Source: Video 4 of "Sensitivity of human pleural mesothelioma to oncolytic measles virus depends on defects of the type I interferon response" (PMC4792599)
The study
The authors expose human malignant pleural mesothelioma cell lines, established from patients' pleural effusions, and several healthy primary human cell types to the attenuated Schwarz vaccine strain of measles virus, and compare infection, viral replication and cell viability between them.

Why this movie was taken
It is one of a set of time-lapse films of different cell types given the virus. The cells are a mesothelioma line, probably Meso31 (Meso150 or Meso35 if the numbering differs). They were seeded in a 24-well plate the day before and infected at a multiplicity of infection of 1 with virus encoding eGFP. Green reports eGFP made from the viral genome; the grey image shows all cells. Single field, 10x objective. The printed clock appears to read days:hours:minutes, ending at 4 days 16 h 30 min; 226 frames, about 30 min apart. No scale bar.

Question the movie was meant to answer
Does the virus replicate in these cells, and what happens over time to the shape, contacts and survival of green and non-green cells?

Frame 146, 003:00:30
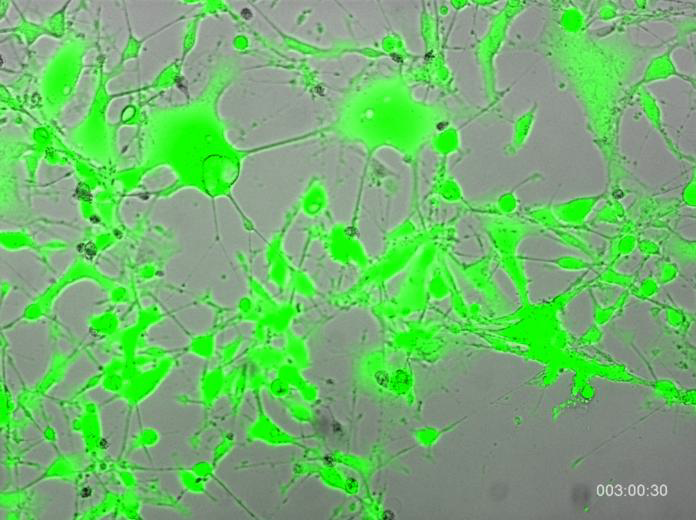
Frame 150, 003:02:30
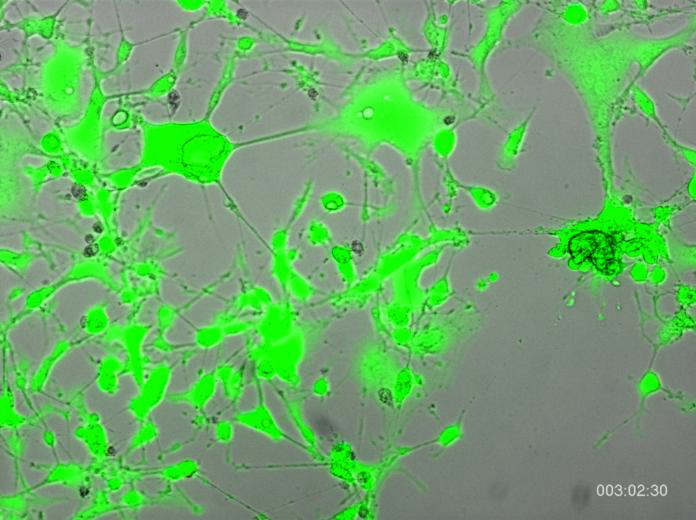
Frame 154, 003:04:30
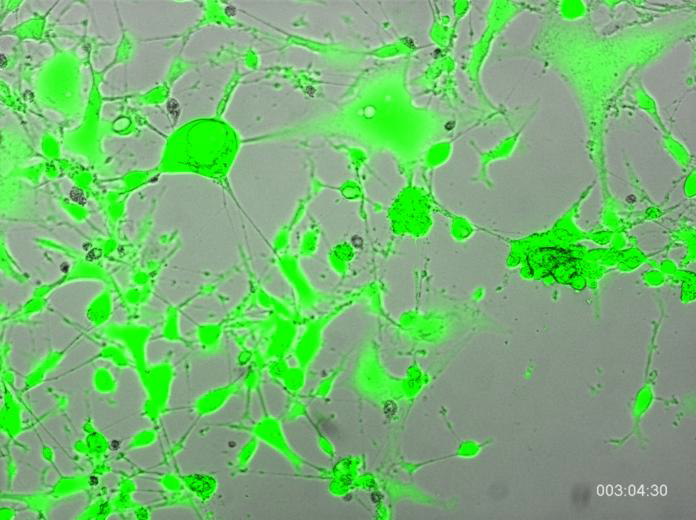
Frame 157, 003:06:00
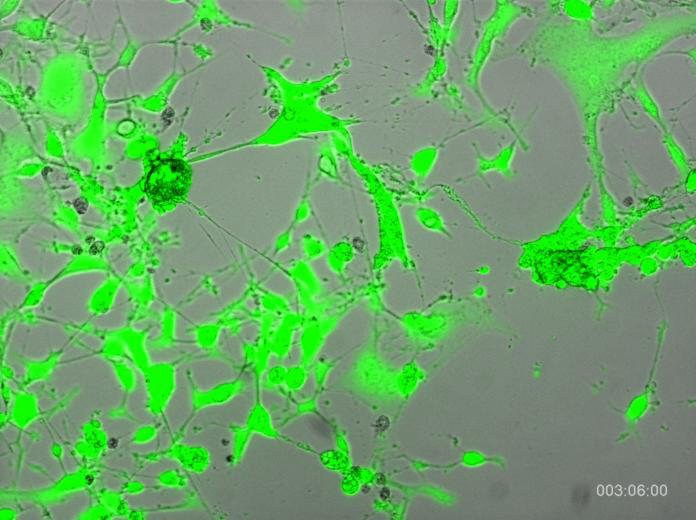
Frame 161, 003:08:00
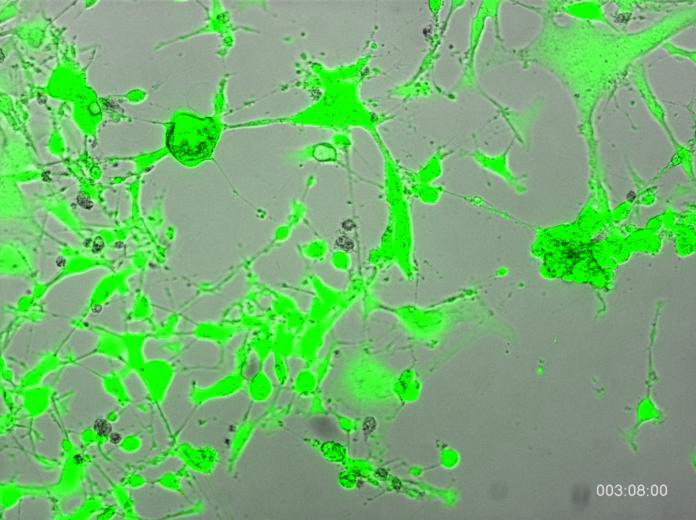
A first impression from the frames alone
Lysis follows anchor loss by a fairly constant delay, although syncytia collapse at very different times and ages. Comparing collapse with loss of eGFP across bodies gives a pattern the notes did not draw out. Seen: the crowded-region syncytium recoils at about 3 d 0 h and empties by about 9:30; the largest collapses at 5:30 and empties by 12:30; the column contracts by about 4:00-4:30 and darkens at 14:30-15:30; the tethered mass draws in at about 5:30 and is dark by about 17:00; the pale syncytium lets go at about 3 d 22:30-23:00 and is nearly dark by 4 d 10:00. The delays are roughly 7-12 h, whereas first visible eGFP or fusion to collapse takes very roughly 20 h (crowded-region) to 45 h (largest). The late pale syncytium fits the same delay. Inference: loss of spreading may start or mark a death programme (anoikis-like signalling, cortical failure, swelling), so lysis would track detachment rather than infection age. The sample is five bodies, some mechanically linked. The lower-central thin body, compact by about 3 d 9:30, ended in a cluster that lysed much later, so the rule is not universal.

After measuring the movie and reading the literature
Virus-fused giant cells collapse, then burst hours later
In measles-infected mesothelioma cultures, all 12 fused or merged green bodies that could be timed first contracted, kept their green contents for about 4 to 13 hours, and then burst; this looks like apoptosis running on into secondary necrosis, but no test of cause was possible.

No movie of this paper alters adhesion, blocks a death pathway or carries a death dye. The cause of death therefore cannot be tested here; what follows is order and timing.

In 12 of 12 bodies that I could time (seven here, five in three other movies), contraction came first, eGFP stayed inside for hours, and was then lost within about one to three frames. Eleven of the 12 put out green balloons as they lysed. They were selected because both events were visible, and six of ten further sites were too merged to judge. Repeated frames and drift do not explain it.

The first reader's times are about right: 8.5, 6.75, 11.5, 11.25 and 10.5 h for the five named bodies; two added bodies give 7.5 and 12.75 h. The claim of a fairly constant delay is weak. Chance re-pairing of the five is as tight in 17% of cases; 3% with the two bodies added after looking. Relative spread is no smaller than for first green to lysis (0.21 against 0.19). Over twelve bodies the range is 3.75-12.75 h, and one untimeable body may have taken 16-19 h.

Anchor loss and contraction cannot be separated. Spread is lost at collapse, and the largest body and one in s007 shrink smoothly before they bleb, which favours the first reader. Against, the column and tethered bodies collapse at 153-156, are pulled out again from 157, and still balloon at 176: regained tension did not rescue them. They are linked, so this is one example, and it does not exclude anchor loss as trigger. My first report said the tethered body stayed attached; that was wrong.

The likeliest reading, from shape alone, is apoptosis followed by secondary necrosis. Necroptosis or bioenergetic death remains possible.

The source reports syncytia and fast death; Figure 1 and Supplemental figure 1 plot bulk fluorescence and viability. Nothing examined gives an interval per syncytium. The nearest paper opened reports syncytia of rVSV-NDV exposing phosphatidylserine and then undergoing secondary necrosis; DFNA5/GSDME links blebbing to ballooning in virus-infected single cells. What is left is timing for individual measles bodies: a new case of a known process. A caspase reporter with a membrane-impermeant dye, caspase inhibition, and gentle early detachment would decide between the readings.

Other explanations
1. Detachment starts death (anoikis-like, first reader), about 12%. For: spread is lost at or before blebbing in the timed bodies; the largest and s007 bodies shrink first. Against: column (collapsed 153-154) and tethered (156) are re-stretched from 157 and still lyse about 11 h later, so regained tension did not rescue them. This does not exclude anchor loss as the trigger. Needs forced early or delayed detachment: not run.
2. Necroptosis, or viral/bioenergetic lysis with passive tension failure, about 15%. For: balloons, leakage; PMC12390950 reports necroptotic signalling in syncytia. Against: hours-long eGFP-tight stage. Needs inhibitors and dye: not run.
3. Mechanical coupling of neighbours: seen for column and tethered (collapse 154-156, first balloons both 176). It makes them one event rather than two, and weakens the constancy claim; compatible with all readings.
4. No delay rule, only one death wave: cannot be rejected for the named five (17% of re-pairings as tight); 3% with two post hoc bodies.
5. Display, focus or bleaching artefact, under 2%.

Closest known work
Nearest: PMC12390950 (opened, passages), fusogenic rVSV-NDV in lung cancer lines. Same: syncytia expose phosphatidylserine, then collapse by secondary necrosis, shed, and differ in pace between lines; necroptosis signalling also found. Left as new here: measles in mesothelioma lines, and the interval for 12 individual bodies.
PMC5216131 (opened, passages): caspase-3 cleaves DFNA5/GSDME; VSV- or etoposide-treated cells go from blebbing to ballooning. Same order; single cells, other viruses.
Abstracts only: PMC8720079, PMC12697764, PMC10657445 (secondary necrosis); PMC6931088, PMC6070779 (reviews); PMC11426520 (measles/Nipah syncytia lose mitochondrial potential).
No per-syncytium measles collapse-to-lysis interval in four searches, a limited search.

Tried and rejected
Automatic lysis detection from green loss gave hundreds of hits, mostly moving cells, so timing is by eye plus ROI traces, not blind.
To check selection, ten detector sites in the main movie were replayed: three were already-timed bodies or next to them; one new body (19,510) contracts about 170-173 and balloons at 188, roughly 8 h; six were merged or ambiguous. None was a clear case of a smooth spread body lysing without prior compaction, but six unresolved sites make this weak.
One body collapses at about 223-226 and is cut off by the end of the movie.
Texture traces did not mark collapse for the crowded body or column, already textured.
Withdrawn from my first version: that the tethered body stayed attached throughout. Its thresholded green area is unchanged because its dim spread edge fell below threshold; frame-by-frame views show it contracts at 156 and is then re-stretched.

